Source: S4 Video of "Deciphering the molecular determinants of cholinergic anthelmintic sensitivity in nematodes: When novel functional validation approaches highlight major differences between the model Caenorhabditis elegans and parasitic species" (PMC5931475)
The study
The authors examine which acetylcholine receptor subunits make up the muscle receptors targeted by the drugs levamisole and pyrantel in parasitic nematodes. They use frog oocytes, transgenic C. elegans, and RNAi by soaking in Haemonchus contortus, a blood-feeding parasite of sheep.

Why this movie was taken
It belongs to a set of films of H. contortus second-stage (L2) larvae, which feed actively and so can swallow siRNA from the medium. Here larvae (Weybridge isolate) were soaked at 20°C in 1 µM siRNA against Hco-unc-63, which encodes a receptor subunit, and are shown after 72 h. Companion films show larvae without siRNA and larvae given siRNA against two other subunit genes. No drug is mentioned for this film. It is a single greyscale view of many unlabelled larvae in liquid, with no fluorescent marker. Frame interval, playback speed and scale are not given, and whether the dish or camera was moved is not stated.

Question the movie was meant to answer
How do larvae soaked in siRNA against Hco-unc-63 move and hold their bodies, and do individuals differ?

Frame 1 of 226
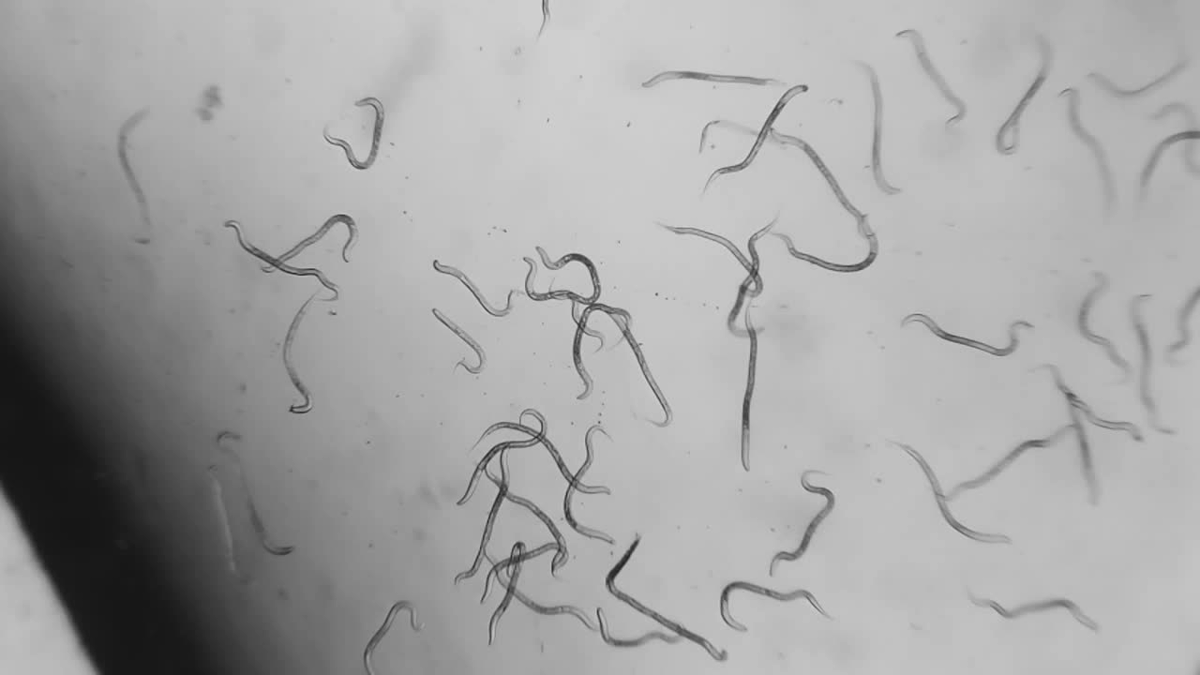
These are Haemonchus contortus second-stage larvae, each a pressurised tube whose body-wall muscle runs lengthwise against an elastic cuticle. Normally, excitatory cholinergic motor neurons contract muscle on one side while, as known from C. elegans, GABA neurons relax the other, so dorsoventral bends travel along the body as a swimming wave. UNC-63 is one subunit of the five-part, levamisole-sensitive acetylcholine receptor that turns released acetylcholine into muscle depolarisation. These feeding larvae have been soaked for 72 h in siRNA against its message. If they swallowed enough and receptor already in the membrane turned over, excitation should weaken; C. elegans unc-63 mutants move poorly but are not fully paralysed, since other receptors remain.

The larvae's postures already differ. Several hold a long, nearly straight midbody with one end hooked, as does a larva near the dish edge; others make deep S-shaped or C-shaped bends, and some lie crossed over one another. The bent bodies show uneven muscle tone along the length, rather than uniform limpness or rigid contraction. Straight shafts with bent ends could reflect bends that fail to spread through the midbody, but could equally be a passing phase of swimming or a resting posture. One frame cannot separate these, nor show knockdown; the test is whether the bends travel.

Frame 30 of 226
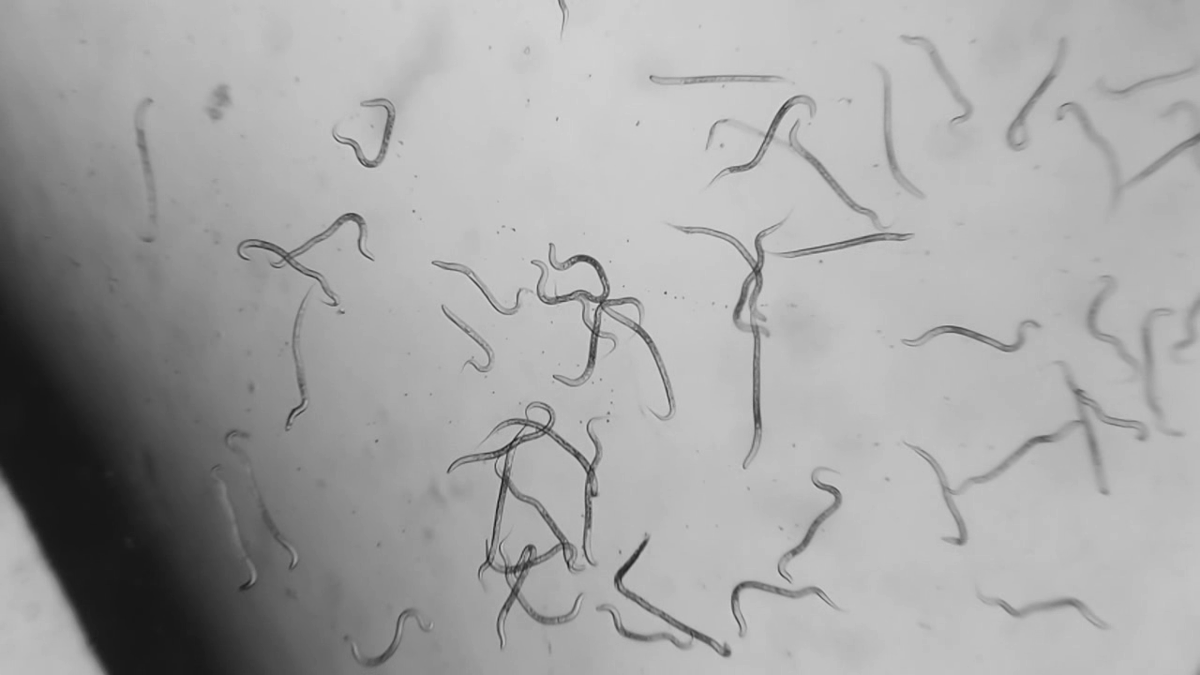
Muscle in many larvae is still active, but most of the bending is confined to one end. Near the dish edge, three neighbours each re-angle one tip: two open their hooks gradually, while the third swings its tip away from its neighbour and into a hook on the opposite side. Their opposite ends barely alter. One larva of the crossed pair curls a previously straighter end into a hook. The movable end is probably the head, though polarity cannot be read here.

Larger bends occur too. The biggest change is beside the central-right cluster, where a larva bent into a deep J relaxes its contracted side within about 20 frames and then lies rod-straight. A larva beside the central tangle also unfolds from a deep curve to nearly straight, and one to the right replaces a hooked end with a shallow arch farther along its body. Midbody muscle can therefore still change length, so this is not general paralysis. Yet no larva shows repeated full-body waves or swims away, and several, including the looped and L-shaped ones, hold their postures. Weakened cholinergic drive that fails to carry bends backward would fit, but so would sluggish or resting larvae. The small shift shared by all is dish or camera movement.

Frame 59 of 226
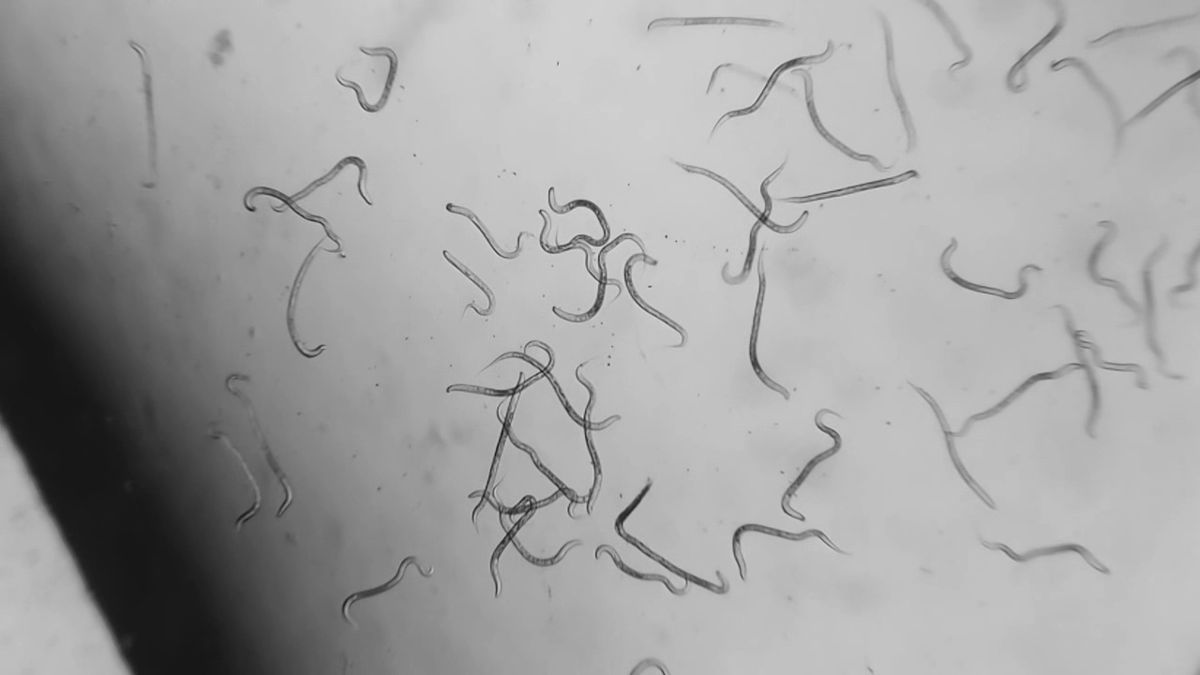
Bends do spread from the end into the midbody in some larvae, which weakens my earlier idea that drive fails to carry them along the body. Near the dish edge, the larva below the crossed pair straightens its hooked tip and curls it the opposite way. Its midbody then bows into a long arc, as expected if antagonistic muscle takes over at the tip and neighbouring muscle is recruited in turn. Its two neighbours deepen curves behind their tips, and the straight larva below the central-right cluster bends one end into a broad J.

Other larvae also reverse curvature: one on the right turns an arched end into a U-shape. A neighbour straightens a hooked end, bends it again and straightens it.

Yet the looped, L-shaped and rod-straight larvae hardly change, and none swims off. Excitation thus remains effective but slow and variable, perhaps from uneven siRNA uptake or residual receptors; ordinary differences in arousal would look the same without the control.

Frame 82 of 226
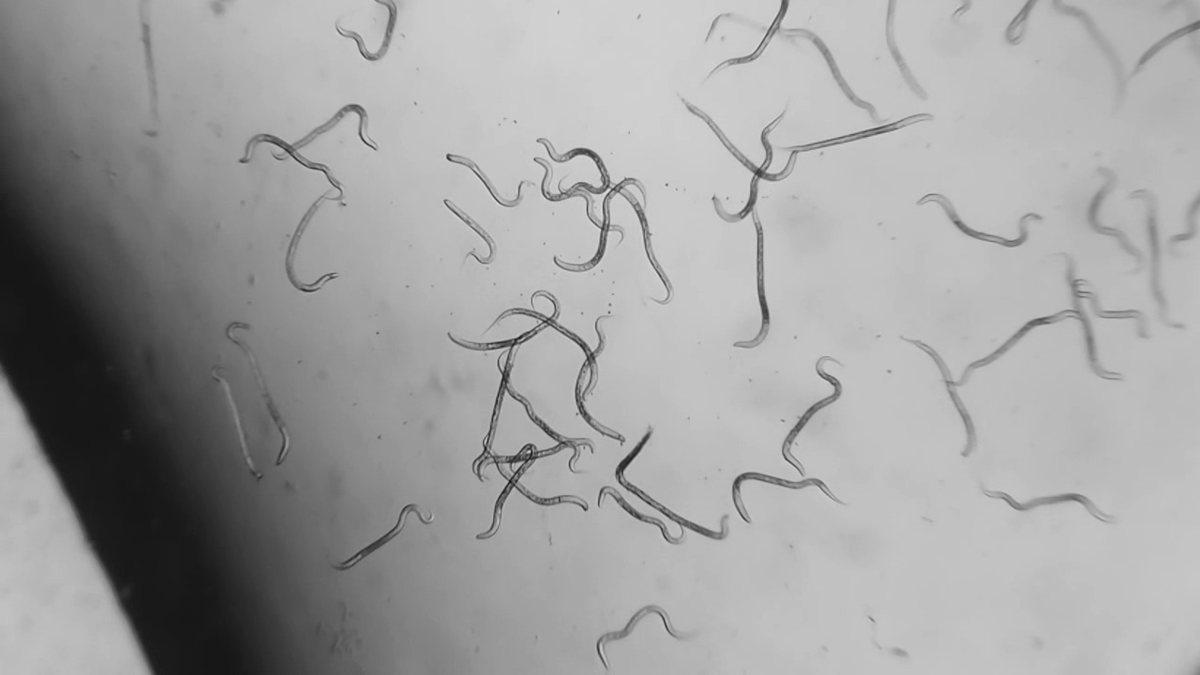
Larvae keep alternating contraction between opposing muscle sides at the active end, but the bends seldom become a swimming wave. The larva closest to the dish edge shows this best. Its bent tip reverses first, then the curve behind it flattens until the body is nearly straight, while the far end keeps its small hook. The bend thus fades instead of travelling the full length, so the spread I described earlier may be only partial in some animals.

The J-shaped larva below the central-right cluster straightens and hooks to the opposite side, and the U-shaped larva on the right flips one arm to become S-shaped. Both sides can therefore still be excited in turn, arguing against a fixed spasm or flaccid paralysis. The L-shaped and rod-straight larvae again barely change.

Reduced UNC-63 could leave enough residual receptor for local bending but poor coordination; low arousal remains possible. The field's shared drift is not swimming.

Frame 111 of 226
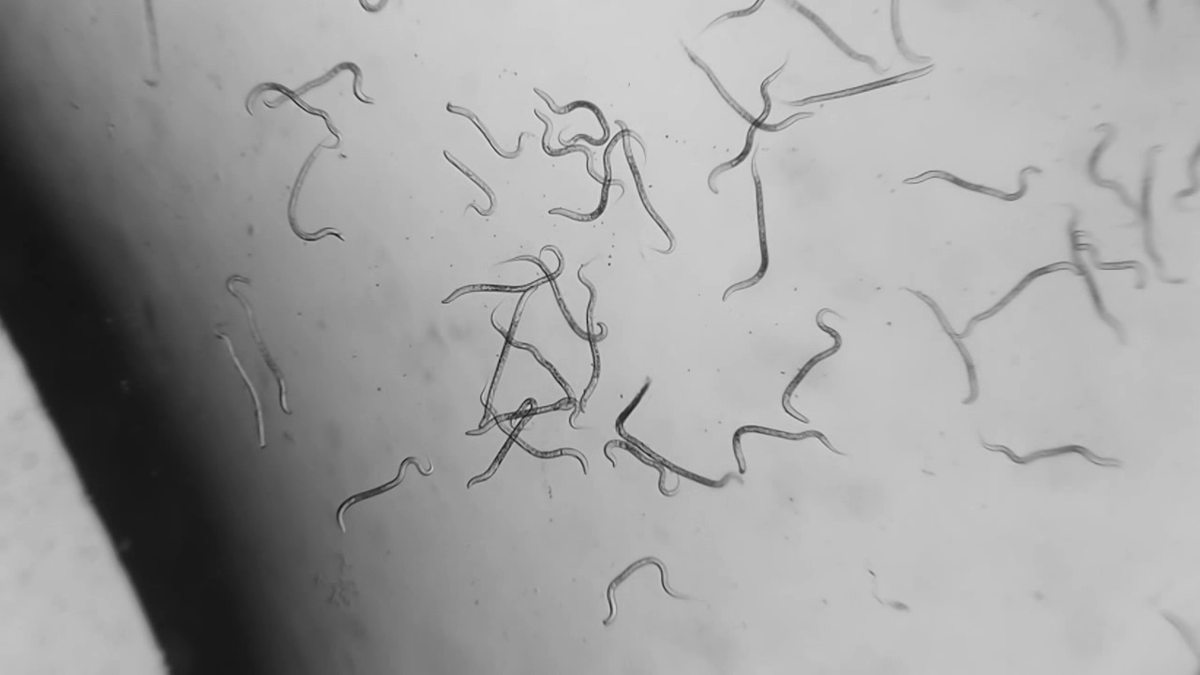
The active ends still swing from one side to the other, so dorsal and ventral muscle there both contract and relax in turn. The hooked larva below the pair at the dish edge shows this clearly: it curls its straighter end one way, the curve bows the adjoining midbody, and then the tip reverses, the arc flattens through a shallow S, and the end finishes hooked to the opposite side. Its far end stays hooked throughout. The pair themselves reverse or bow their lower halves and then straighten, with their opposite hooked ends scarcely altered. This supports partial spread of bends.

Larvae in the upper-right cluster also reverse or open end bends, but the long rod beside them and the L-shaped larva persist, and none swims away. In C. elegans, ACR-16 receptors excite muscle without UNC-63 (PMC9632837), and H. contortus L2 muscle also carries ACR-26 and ACR-27, which together form a receptor lacking UNC-63 (PMC4666645). Such receptors, or leftover UNC-63, could sustain these movements. The end-to-end contrast may reflect weaker excitation farther along, but unstimulated foraging by an otherwise resting larva could look the same.

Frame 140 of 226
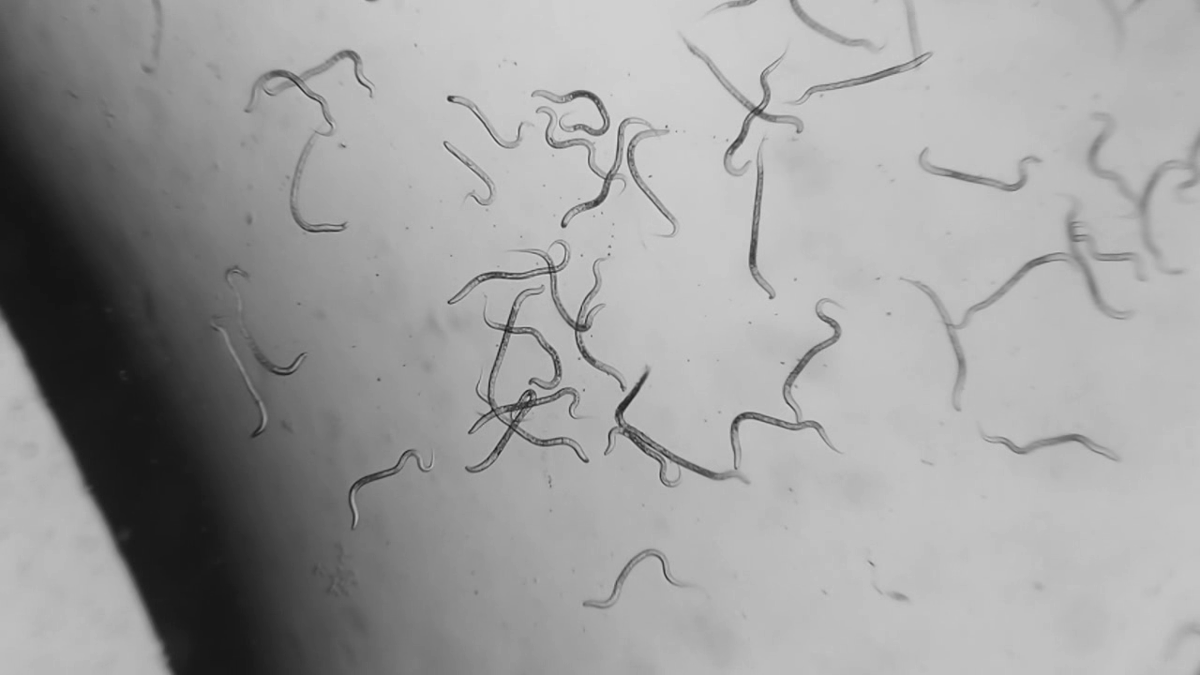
Bends are again passing from an active end into the midbody, and the clearest case is the larva at the right side of the central tangle. Its lower tip turns outward first, the curve then deepens behind it, and by the end the midbody is bent while the tip has partly straightened. The bend has thus moved along the body rather than merely widened, as expected if muscle contracts in sequence while the opposing side relaxes. The inner larva of the dish-edge pair does the same over a shorter stretch: its tip curls away from its neighbour, the curve grows into a broad J behind it, and the tip then begins to turn back, while its far hook stays put.

Other larvae stop short of this. The J-shaped larva below the central-right cluster unbends its tip and points it the other way, but its shaft stays straight. Its still end tapers finely like a tail, so the active end is probably the head, making polarity less obscure than I first said. The outer larva of the dish-edge pair only curls a new hook at its tip.

The L-shaped larva and long rod hold their postures, and none swims off. Residual or alternative receptors could explain this variation, but so could differing arousal.

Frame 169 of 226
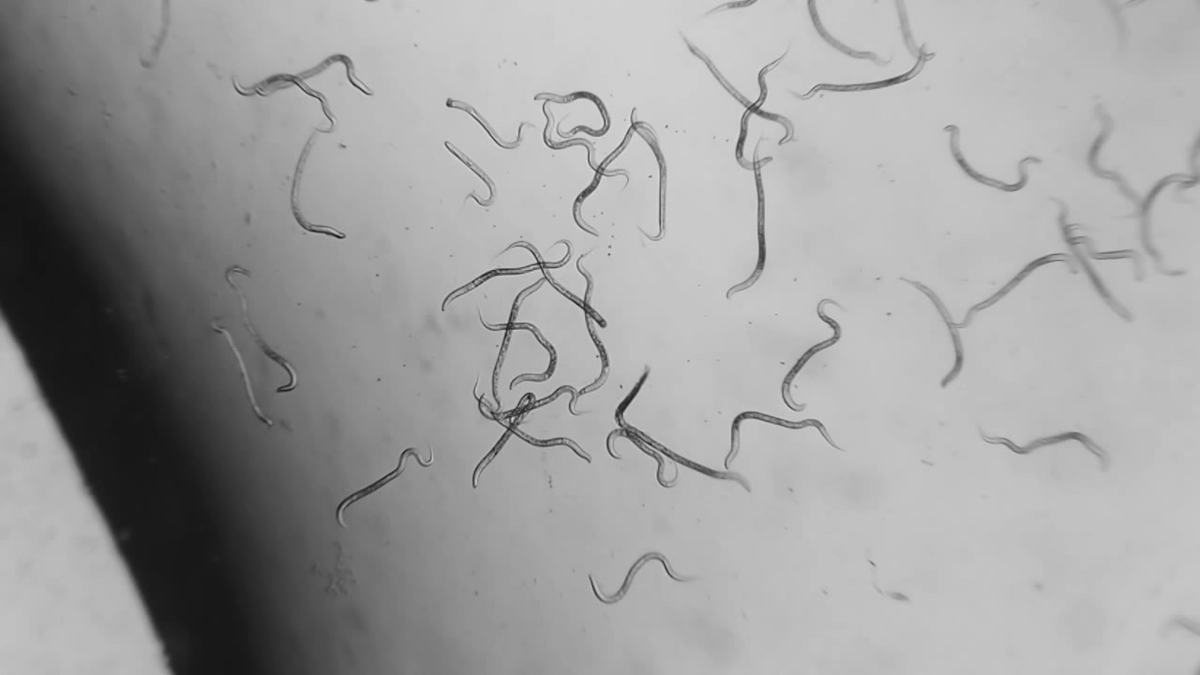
Opposing muscle fields are now exchanging roles over much of the body in some larvae, so weak drive has not abolished midbody reversal. The larva on the right of the upper-central group shows this best: its upper tip turns, the C-shaped midbody flattens, then bows the opposite way. Its fine lower tip stays hooked. Another larva, at the right of the central tangle, swings its lower end across to the opposite side and the curve deepens behind it.

Its neighbour unfolds its hook and holds that half straight. There the active end is blunt and the quieter one tapers finely, strengthening the head-versus-tail reading.

A long, straight larva in the upper-right cluster now bows toward one end, so rod-like posture need not mean paralysis. The curled larva at the top of the upper-central group and two short, hook-ended neighbours barely change, and none swims off. Residual UNC-63 or other receptors probably suffice for slow bending; low arousal remains an alternative.

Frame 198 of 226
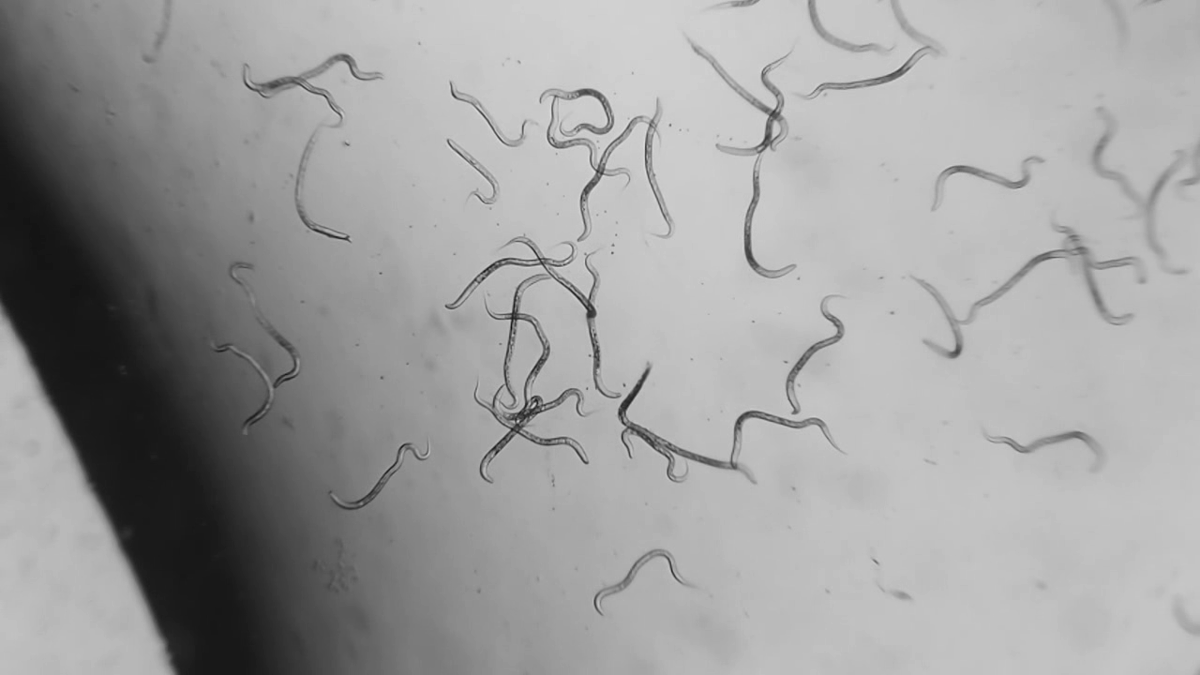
Several larvae complete about one half-cycle at their active end: one muscle side relaxes, the body passes through nearly straight, and the opposite side contracts. The J-shaped larva below the central-right cluster shows the order clearly. Its lower tip unbends, turns to the other side, and then the curve deepens behind it into a J while the shaft further back stays nearly straight. The larva at the right of the central tangle also reverses its tip as its midbody bow flattens. On the right, a U-shaped larva flips one arm into an arch, but its other end keeps the same hook.

These smooth reversals suggest that alternating motor drive is intact; what looks limited is the spread of bends to the rear, or the drive to swim at all. The outermost larva by the dish edge, nearly straight at the start, bows through most of its length into an arc, so its midbody muscle can still be recruited strongly. The L-shaped larva, the curled larva of the upper-central group and the two short hooked larvae stay almost fixed, and none swims off. Patchy loss of UNC-63 could produce this range, but so could differing arousal.

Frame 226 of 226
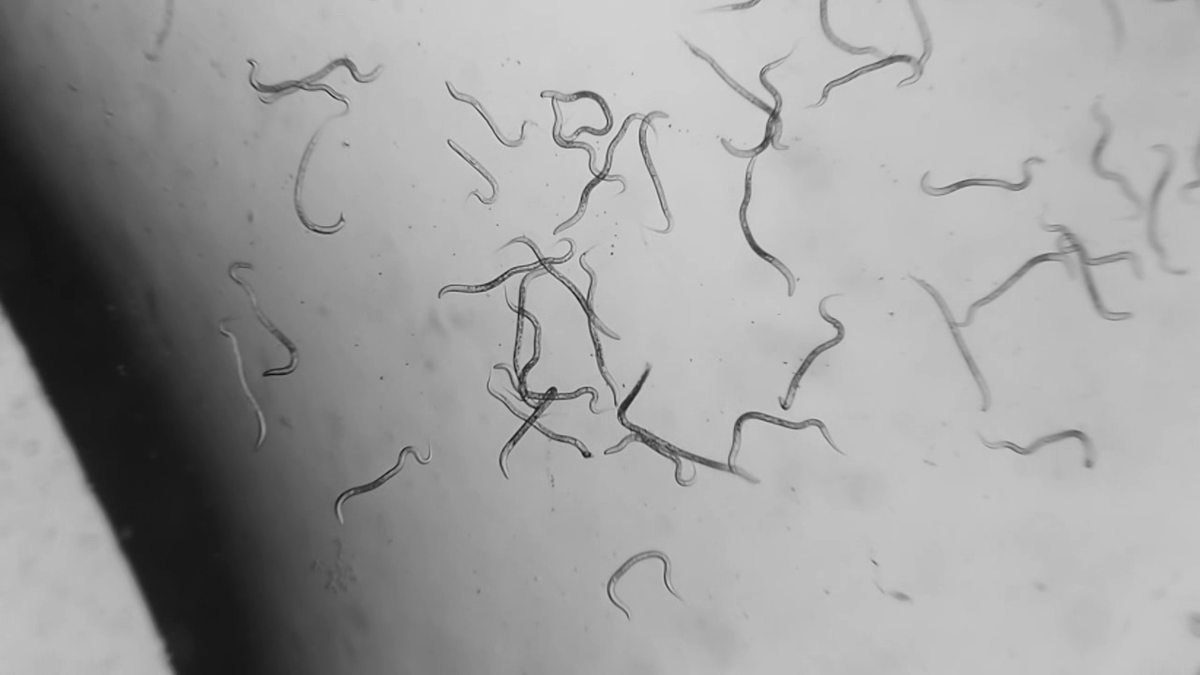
Alternating excitation of opposing body-wall muscle is still working at the end of the film. The larva on the right of the upper-central group shows it best: its upper half bows into a C with the tip pointing one way, then the curve flattens as the tip swings across, while its fine lower end stays hooked. The long J-shaped larva below the central-right cluster opens its curve and tips slightly the other way. On the right, an arched larva flattens and hooks its end oppositely, and a neighbour unfolds its hook into a nearly straight shaft.

The L-shaped larva, the curled larva of the upper-central group and two short hooked larvae remain almost fixed, and none swims away. Larvae thus differ greatly in activity, but most moving ones bend slowly from one end. This film shows limited rearward spread of bends, not its cause. Partial UNC-63 loss, with other receptors sustaining movement, is plausible, but low arousal cannot be excluded from this film alone.

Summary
Body-wall muscle bends these larvae when motor neurons excite one side while the other relaxes; UNC-63 is one subunit of a muscle receptor receiving that excitation. The frame interval is unknown, so times are frame numbers.

Straight, hooked and deeply curved larvae coexisted at frame 1. By about frame 20 a deeply bent larva beside the central-right cluster had relaxed into a straight rod. By frame 59, one end of many larvae was bending, sometimes recruiting the midbody. The larva below the central-right cluster went from straight to a J by 54, hooked the opposite way by 82, had recurved to the first side by 198 and was opening at 226. One larva near the dish edge needed about 55 frames for each full swing of its active end. The active end is probably the head: where resolved it was blunt, while quieter ends tapered. By frame 169, one upper-central larva had reversed its midbody curvature, and the rod was beginning to bow. The L-shaped larva and two short hooked larvae barely changed through 226. No larva clearly swam away. The first looped larva left the view after about frame 111, so its later stillness cannot be judged.

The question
The movie answers the descriptive question fairly clearly, but the effect of siRNA only partly. Most moving larvae bend slowly from one end while the rest stays straight, bowed or hooked; some spread bends into the midbody (frames 59, 140, 169). Reversals in frames 59, 111 and 226 argue against general paralysis or fixed spasm. Individuals differ strongly: some reverse repeatedly, while the L-shaped and short hooked larvae stay almost fixed.

The companion film without siRNA looks different: several larvae thrash, reversing curvature over much of the body about every 20 frames, although others there bend slowly or lie still. The Hco-unc-38 film shows slow, end-limited bending much like this one, and the Hco-acr-8 film mixes thrashing with nearly still larvae. The contrast therefore fits weakened muscle excitation. It is only suggestive: the films differ in magnification and crowding, equal playback speed is not stated, and knockdown is not measured here. Incomplete knockdown, other muscle receptors such as ACR-26/ACR-27 (PMC4666645), low arousal or poor health could all contribute to the variation.

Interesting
1. Hooks at quiet ends persist while opposite ends reverse, as in the right-hand larva with an S-shaped end (frames 1–226). Head muscle may have receptors or innervation less dependent on UNC-63. But some untreated larvae also keep a hooked tail while the head bends, so this may be a normal posture. The asymmetry is clear, its cause uncertain. Curvature kymographs against control siRNA, plus receptor localisation, would test it.

2. Some crossed larvae keep nearly the same contact point, including a Y-shaped pair on the right (frames 1–226). Adhesion could anchor bodies and block swimming independently of muscle. I am moderately sure the contacts persist, but adhesion is a guess. Separate larvae and compare movement singly.

3. Two neighbouring immobile larvae are about a quarter shorter than most others that can be measured singly. They might be younger, stunted or entering moult lethargus, rather than strongly silenced. The size difference is fairly clear, the link to stillness weak with two animals. Stage them, test touch responses and feeding, and measure unc-63 mRNA in single larvae.

